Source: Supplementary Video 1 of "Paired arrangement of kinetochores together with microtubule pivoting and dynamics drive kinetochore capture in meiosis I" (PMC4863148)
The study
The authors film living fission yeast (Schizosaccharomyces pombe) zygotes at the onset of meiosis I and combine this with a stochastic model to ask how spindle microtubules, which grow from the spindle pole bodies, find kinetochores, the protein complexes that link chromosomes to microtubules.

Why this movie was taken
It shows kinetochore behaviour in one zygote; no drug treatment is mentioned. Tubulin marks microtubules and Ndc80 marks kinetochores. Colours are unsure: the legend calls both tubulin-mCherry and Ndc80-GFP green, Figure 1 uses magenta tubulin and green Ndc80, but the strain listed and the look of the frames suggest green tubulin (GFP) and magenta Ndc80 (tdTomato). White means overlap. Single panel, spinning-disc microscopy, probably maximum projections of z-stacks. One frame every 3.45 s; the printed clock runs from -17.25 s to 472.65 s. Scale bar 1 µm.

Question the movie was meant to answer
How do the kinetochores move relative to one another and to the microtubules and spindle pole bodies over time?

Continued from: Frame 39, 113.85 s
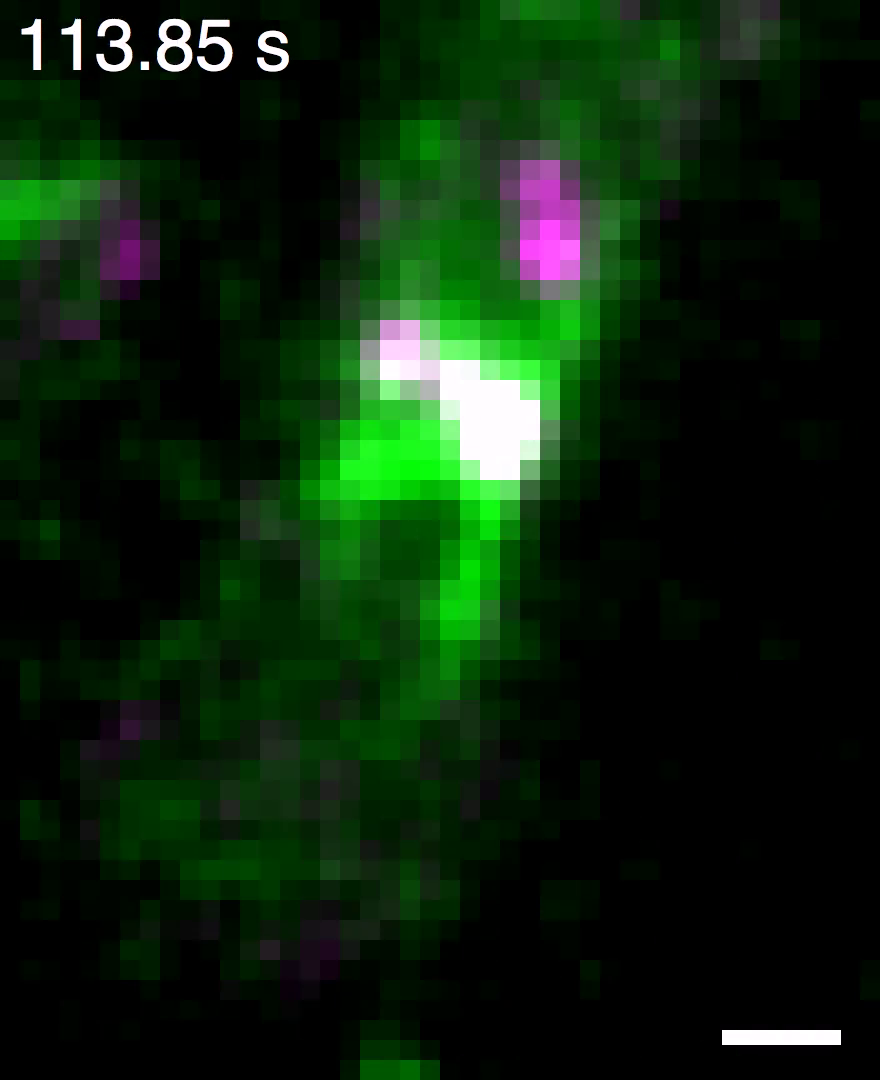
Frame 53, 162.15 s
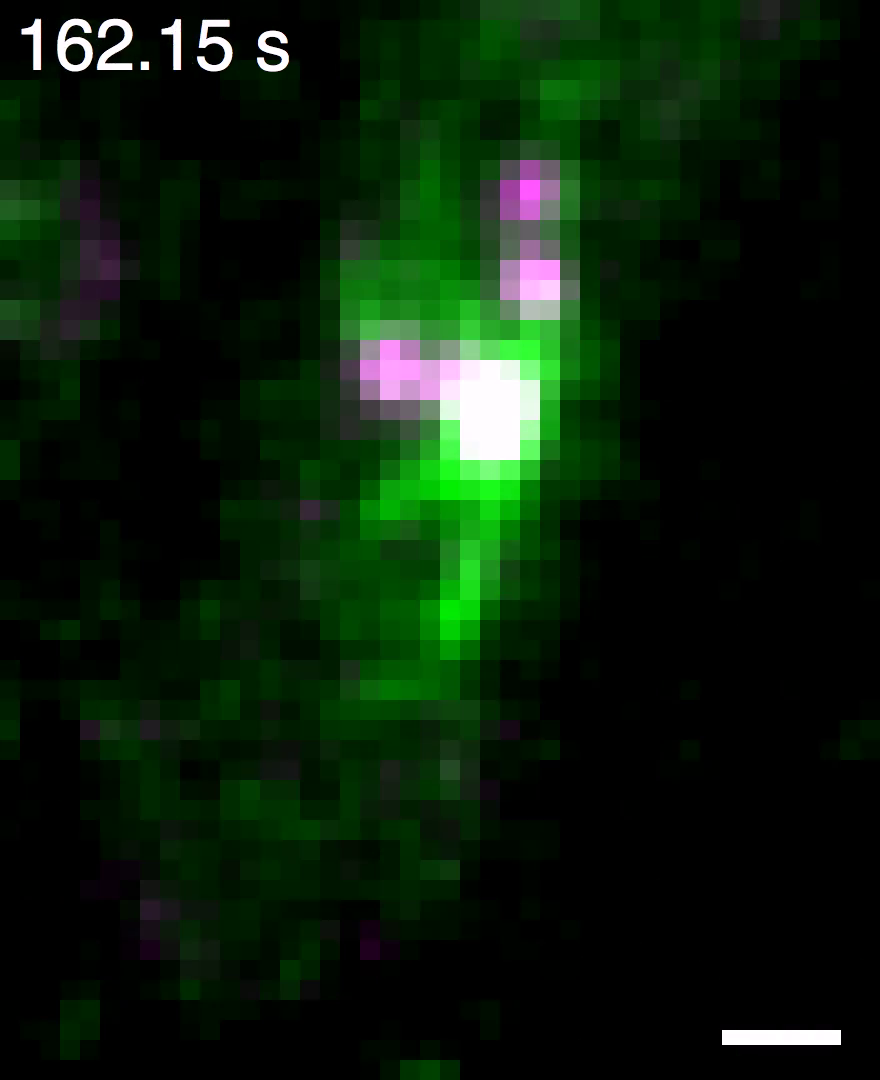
The array has probably caught one kinetochore of the distant pair and begun pulling it poleward. By 131.10 s its nearer member overlaps a tubulin streak continuous with the main mass. It first drifts outward to about 1.8 µm from the mass, then moves inward between 144.90 and 162.15 s to about 1.15 µm (roughly 2 µm/min). Its partner hardly moves, so their spacing opens from about 0.35 to 0.7 µm, as if linked chromatin were being stretched. The bright tubulin link shortens with it, favouring end-on pulling by a depolymerising microtubule over sliding, and making the earlier cytoplasmic reading of the streak less likely. Reorientation of the pair could still contribute, so persistence matters.

The middle cluster's outer end comes to about 0.7 µm at 138.00 s while tubulin surrounds it and reaches past it, then returns to 0.9 µm as that tubulin fades. An Ndc80 bridge still joins it to the mass, consistent with only the inner kinetochore being held.

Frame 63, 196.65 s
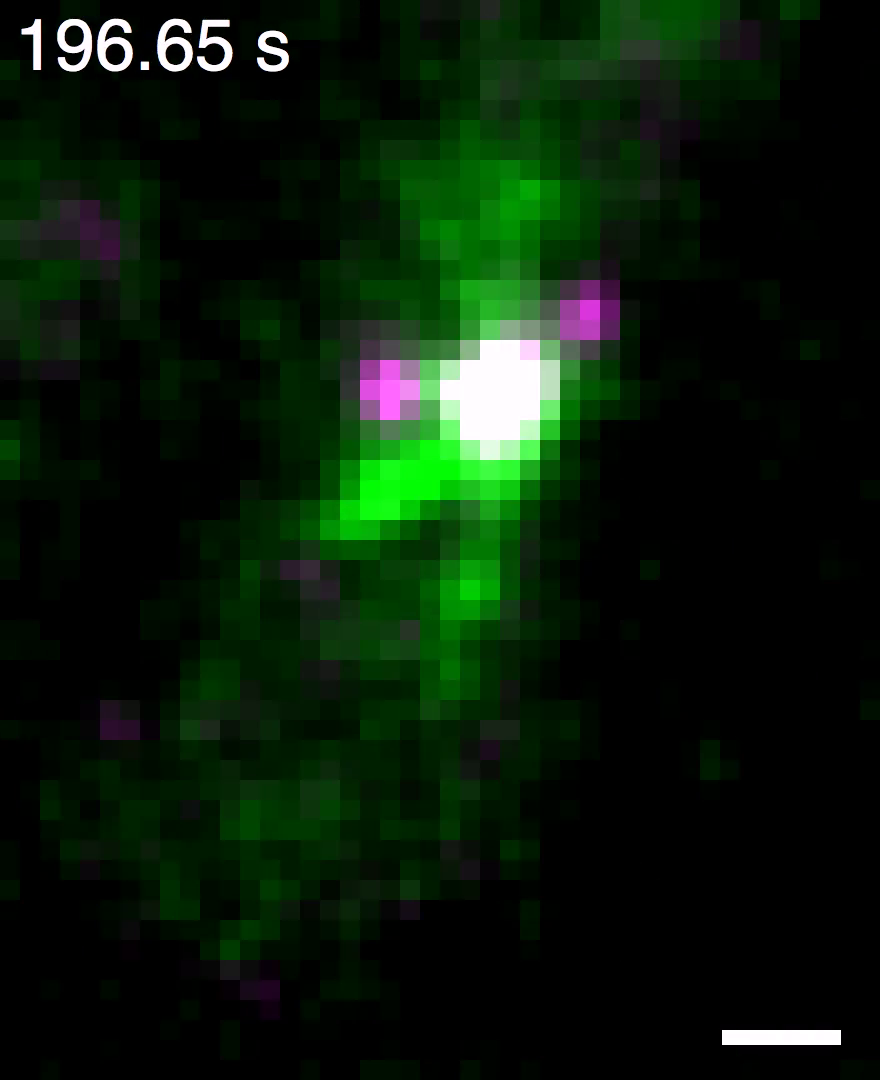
The array confirms its capture of the distant pair: the nearer kinetochore completes its poleward run, and its partner follows. The nearer Ndc80 spot closes from about 1.1 to 0.6 µm from the mass centre by 172.50 s (roughly 3 µm/min) and has largely merged by 179.40 s, so reorientation alone no longer explains its movement. Its partner comes in from about 1.9 to 0.95 µm by 186.30 s, then stalls. Linked chromatin probably dragged it, as expected for paired homologues. A microtubule may have helped at first, because tubulin at the partner reaches over three times the cytoplasmic level at 169.05–175.95 s. It then drops to about twice that level by 182.90 s, while the partner is still coming in.

The middle cluster's Ndc80 bridge disappears by 179.40 s as the inner kinetochore probably settles into the mass. The outer one stays about 0.9 µm out, which suggests it is still tethered rather than pulled. A tubulin arm beside it regrows and brightens from 179.40 s to about 1.8 µm, but passes it without clear overlap: growth alone does not make a capture.

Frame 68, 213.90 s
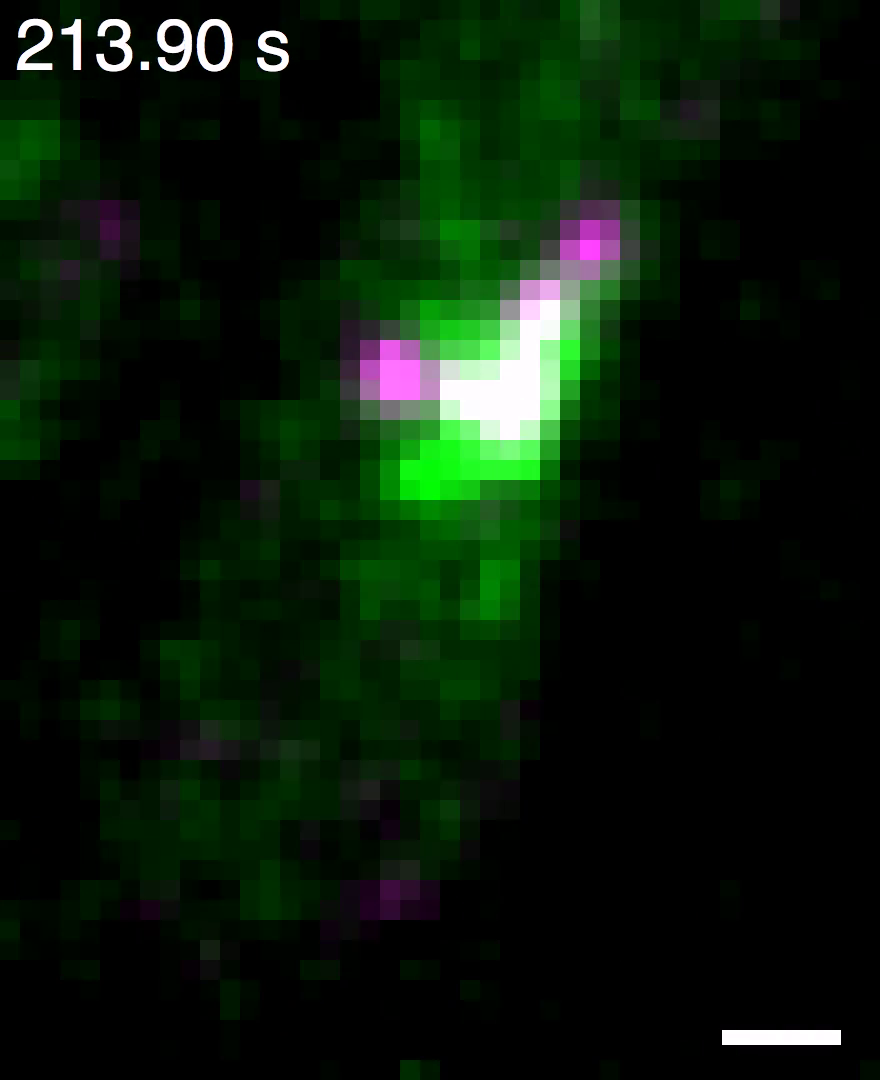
The array holds its captured kinetochores, but one is probably moving away from the pole again, so capture here has not meant permanent poleward movement. The distant pair's trailing kinetochore loses the ground it had gained, moving from about 1.0 to 1.55 µm from the mass centre after 200.10 s (roughly 2.4 µm/min). It starts outward before the mass visibly stretches, with no clear tubulin reaching it, so elastic recoil of chromatin is more likely than pushing by a microtubule. From 210.45 s, Ndc80 and tubulin extend together from the mass toward it. The simplest reading is that its captured partner is moving out on a regrowing microtubule, perhaps helped by tension between the two. Separating spindle poles could also stretch the mass, though no second pole is resolved.

The opposite arm shortens from about 1.8 to 1.2 µm, mostly after 207.00 s, probably by depolymerisation, or by tilting. The middle cluster's outer kinetochore stays about 0.9 µm out; overlap at its inner edge does not establish capture.

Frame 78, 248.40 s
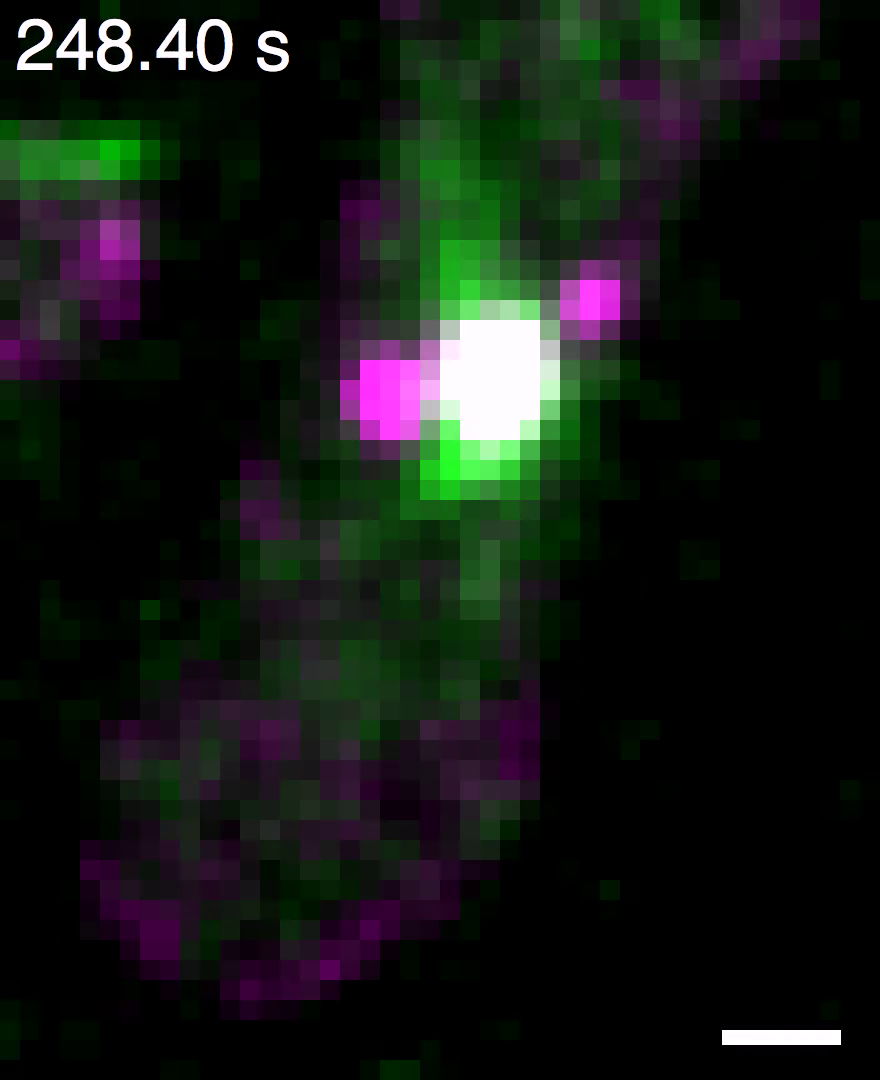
The array lets the distant pair move out and then draws it back, so poleward movement is reversible, probably without the captured kinetochore being released. By 220.80 s the captured partner reappears as a separate Ndc80 spot about 0.9 µm from the mass, directly supporting the outward move suggested earlier. Tubulin still joins it to the mass, at more than five times the cytoplasmic level and about as strong as during its first inward run, so it most likely rides out on a growing microtubule. Ndc80 signal rises across the whole cell from about 224 s, so its apparent strength relative to tubulin does not report a change in attachment. The pair stays out until about 234.60 s. The captured partner then sinks back into the mass by 241.50 s, while the trailing one comes in from about 1.5 to 1.05 µm (roughly 2 µm/min), probably dragged through linked chromatin. The mass rounds up again, weakening the idea that pole separation stretched it.

The opposite arm regrows to about 1.8 µm by 231.15 s, then shrinks to about 1.2 µm. Tubulin strengthens between the two targets from 238.05 s, perhaps a new searching microtubule or a cytoplasmic one. The middle cluster's outer kinetochore stays about 0.9–1.0 µm out, beside the mass but not drawn in.

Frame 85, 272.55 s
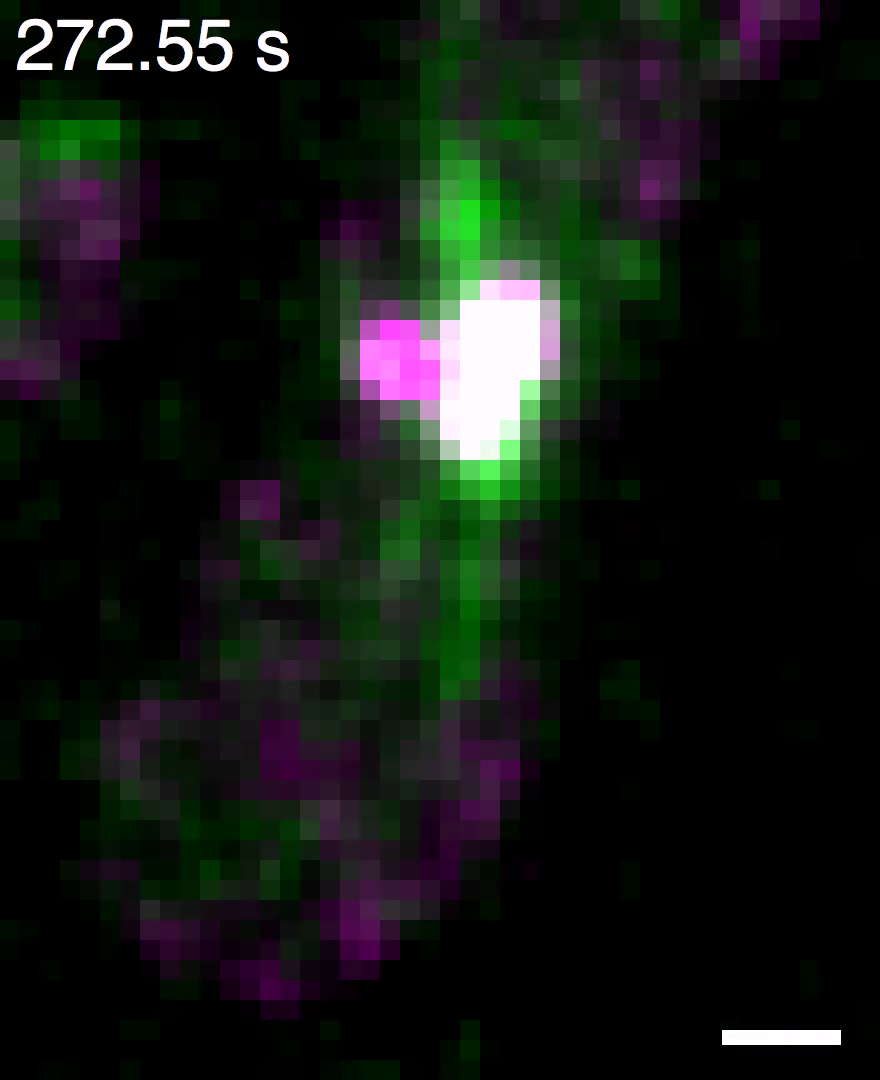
The array has now gathered both kinetochores of the distant pair at the pole. The trailing Ndc80 spot holds about 1.05 µm from the mass until 258.75 s, then moves in to about 0.7 µm by 269.10 s (roughly 2 µm/min) and has merged with it by 272.55 s. Its captured partner, still within the mass, may have dragged it through linked chromatin. Late overlap with tubulin also allows direct capture close to the pole, where short microtubules are dense. The mass becomes elongated as the kinetochore joins it, so this is not good evidence for pole separation.

The middle cluster's outer kinetochore comes in from about 0.9 to 0.6 µm by 258.75 s, then returns to about 0.8 µm. This resembles a tethered excursion or a transient attachment; slightly more tubulin overlaps it at the end.

The opposite arm briefly extends at 251.85 s, then shrinks. Tubulin between the two targets sharpens into a thin streak that misses both kinetochores, and it roughly lines up with fainter tubulin beyond the mass, favouring a cytoplasmic microtubule.

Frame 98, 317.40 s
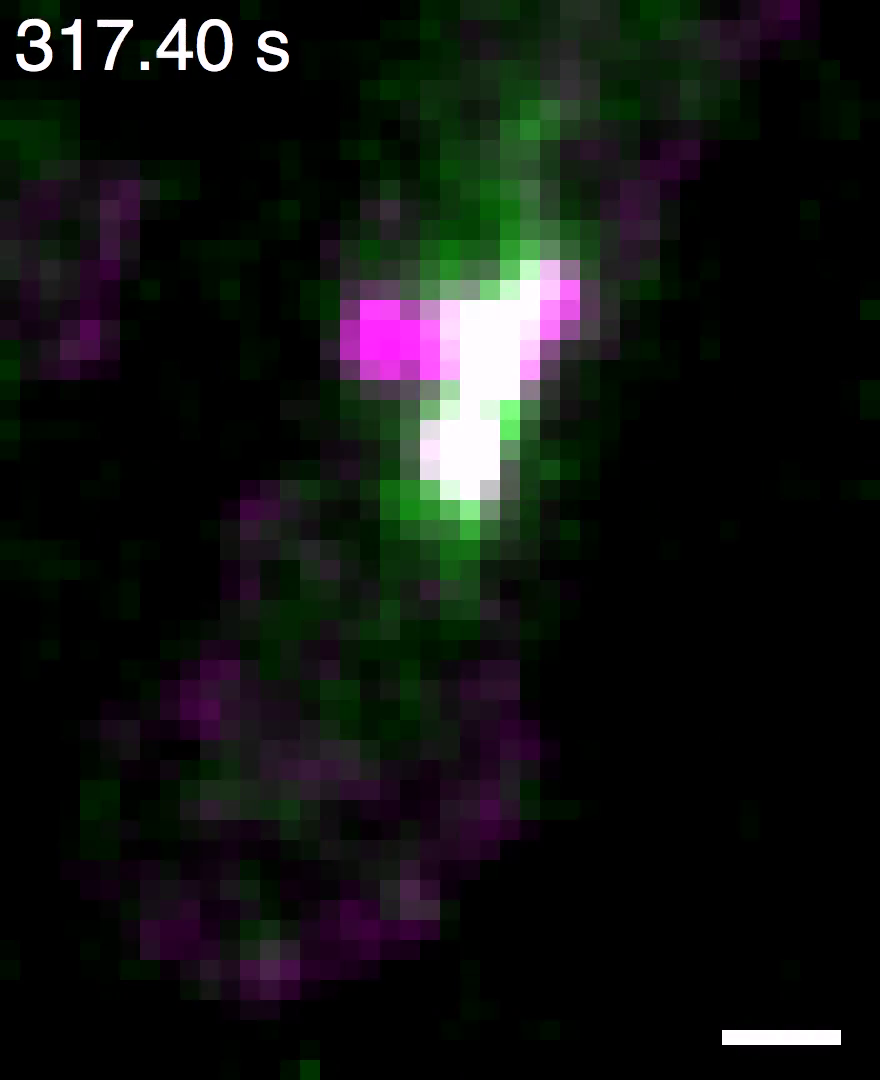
The array is reorganising from one compact focus into an elongated, two-lobed structure, making early separation of the spindle poles plausible. The region where tubulin and Ndc80 overlap grows from about 1.6 to 2.1 µm, narrows at its middle by 303.60 s, and ends with lobes about 1 µm apart, joined by tubulin. A short bipolar spindle would look like this, but both lobes carry kinetochores, so captured kinetochores moving outward on microtubules could also divide the mass; saturation hides any poles. The elongation at 272.55 s may therefore have been an early stage rather than only a kinetochore joining.

An Ndc80-rich tip emerges from the side away from the middle cluster's outer kinetochore, becoming distinct by 303.60 s. At least one gathered kinetochore has probably shifted outward, without necessarily detaching.

A slanting tubulin arm from the array reaches the middle cluster's outer kinetochore, most clearly at 286.35 and 293.25 s, then has withdrawn from it by 296.70 s. The kinetochore stays about 0.9–1.0 µm out: probably a microtubule contact without lasting traction. The tubulin streak that ran between the two former targets is still long at 293.25 s, then gives way to weaker, diffuse tubulin, and the streak beyond the opposite end fades.

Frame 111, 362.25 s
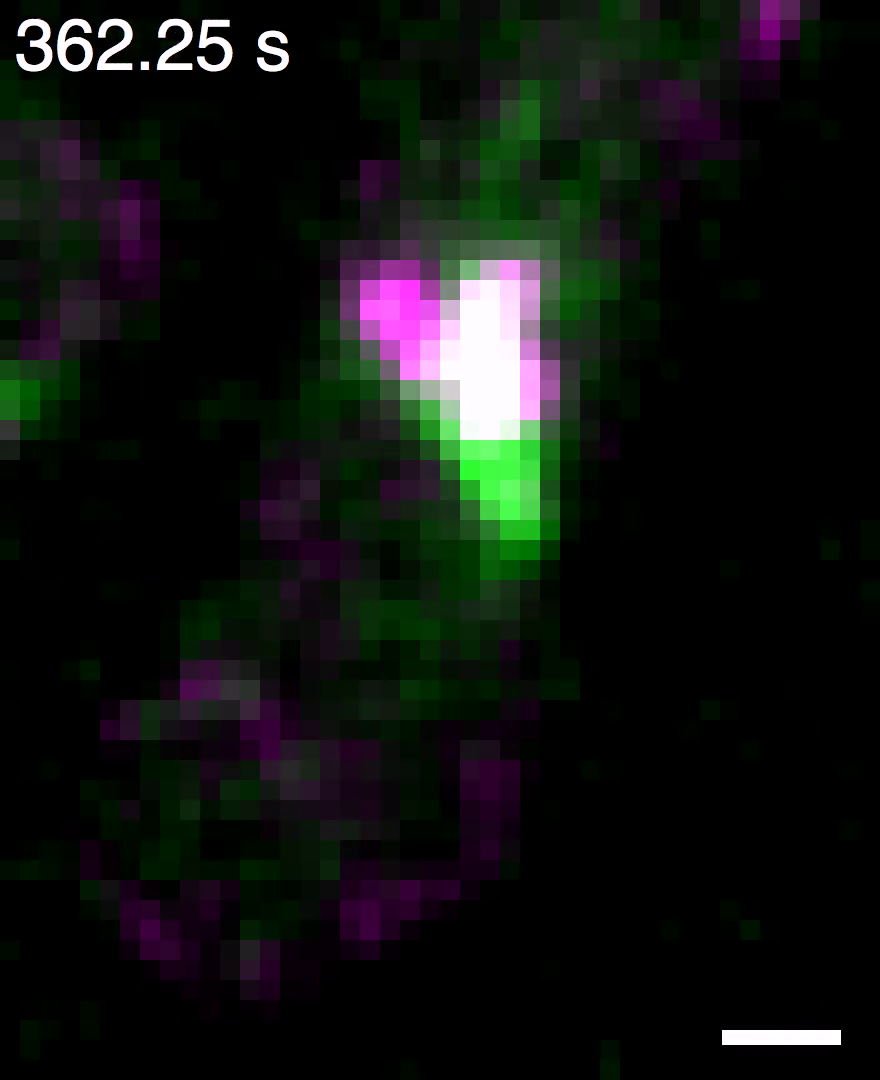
The array now behaves more like a short bipolar spindle, with its kinetochores collecting away from one end. The narrowing between the two lobes fills in by 324.30 s, so the lobes were probably shifting kinetochore groups rather than the poles themselves. The region shared by Ndc80 and tubulin then shortens from about 2.1 to 1.5 µm, as the protruding Ndc80 tip merges back and kinetochores leave the opposite end. That end later becomes a bright tubulin segment about 1 µm long with little Ndc80. Kinetochores moving away from one pole, as their attachments to the two poles change, would explain this, but so would a microtubule bundle growing beyond them.

Short tubulin projections leave both ends around 331–342 s and have largely faded by 355.35 s, which favours two nucleating poles, still unresolved. The array also pivots by about 20–25°, mostly after 345 s, swinging one end toward the middle cluster's outer kinetochore.

That kinetochore stays about 0.9–1.0 µm out. From 355.35 s a slanting Ndc80 bridge joins it to the array, perhaps its partner being stretched toward it, with no lasting approach.

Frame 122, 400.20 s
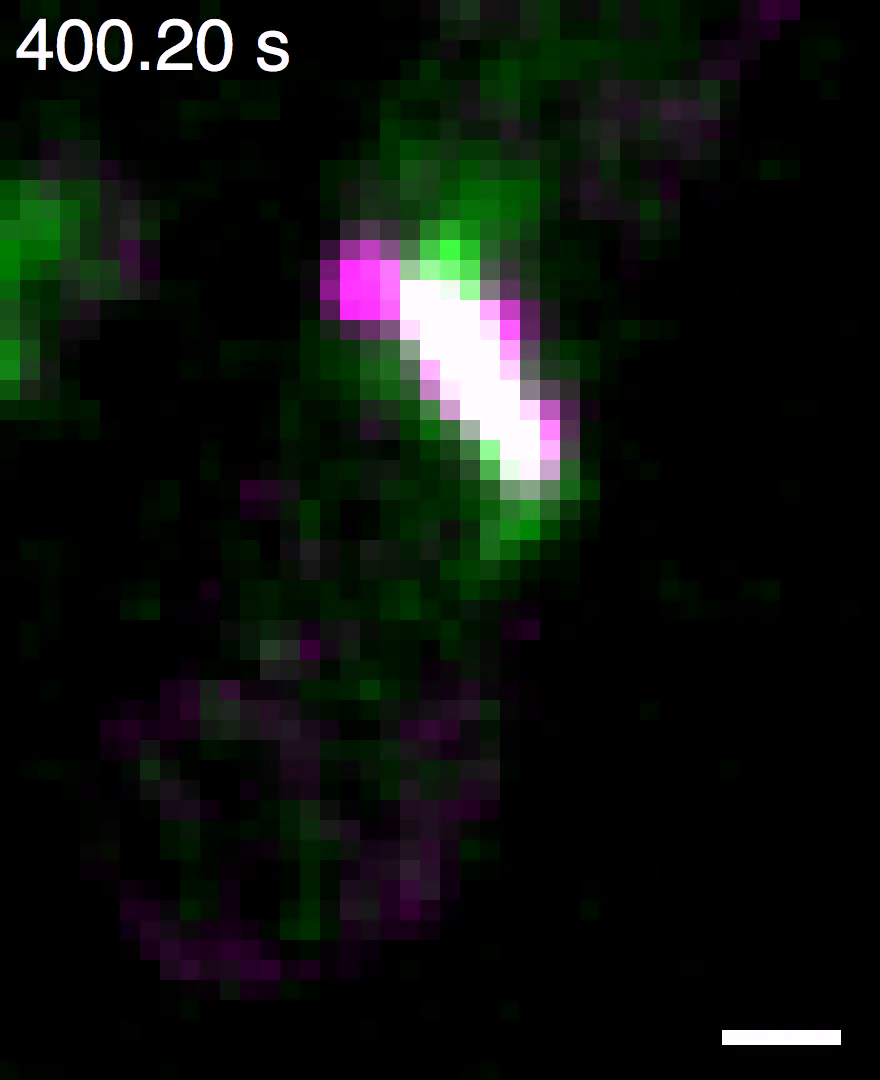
The array now carries kinetochores along both halves, as expected if a short bipolar spindle is trading them between its poles. The end that held mostly tubulin regains Ndc80 by 382.95 s. A separate Ndc80 spot is clear there by 386.40 s and sits about 1.1 µm from the main group at 393.30 s, joined to it by tubulin with little Ndc80. At least one kinetochore has probably been pulled toward that pole, perhaps because its attachment switched poles. By 400.20 s Ndc80 fills the gap, so others may be shifting along the array. The array itself hardly lengthens, so this is mainly kinetochore redistribution, although the poles remain unresolved.

The array also pivots by a further 20°, bringing its near end to roughly 0.5 µm from the middle cluster's outer kinetochore. That kinetochore's slanting Ndc80 bridge disappears by 382.95 s, leaving a compact spot, which fits relaxation of stretched chromatin. It still lacks clear tubulin overlap and moved slightly outward: the array came to it, so capture is not shown.

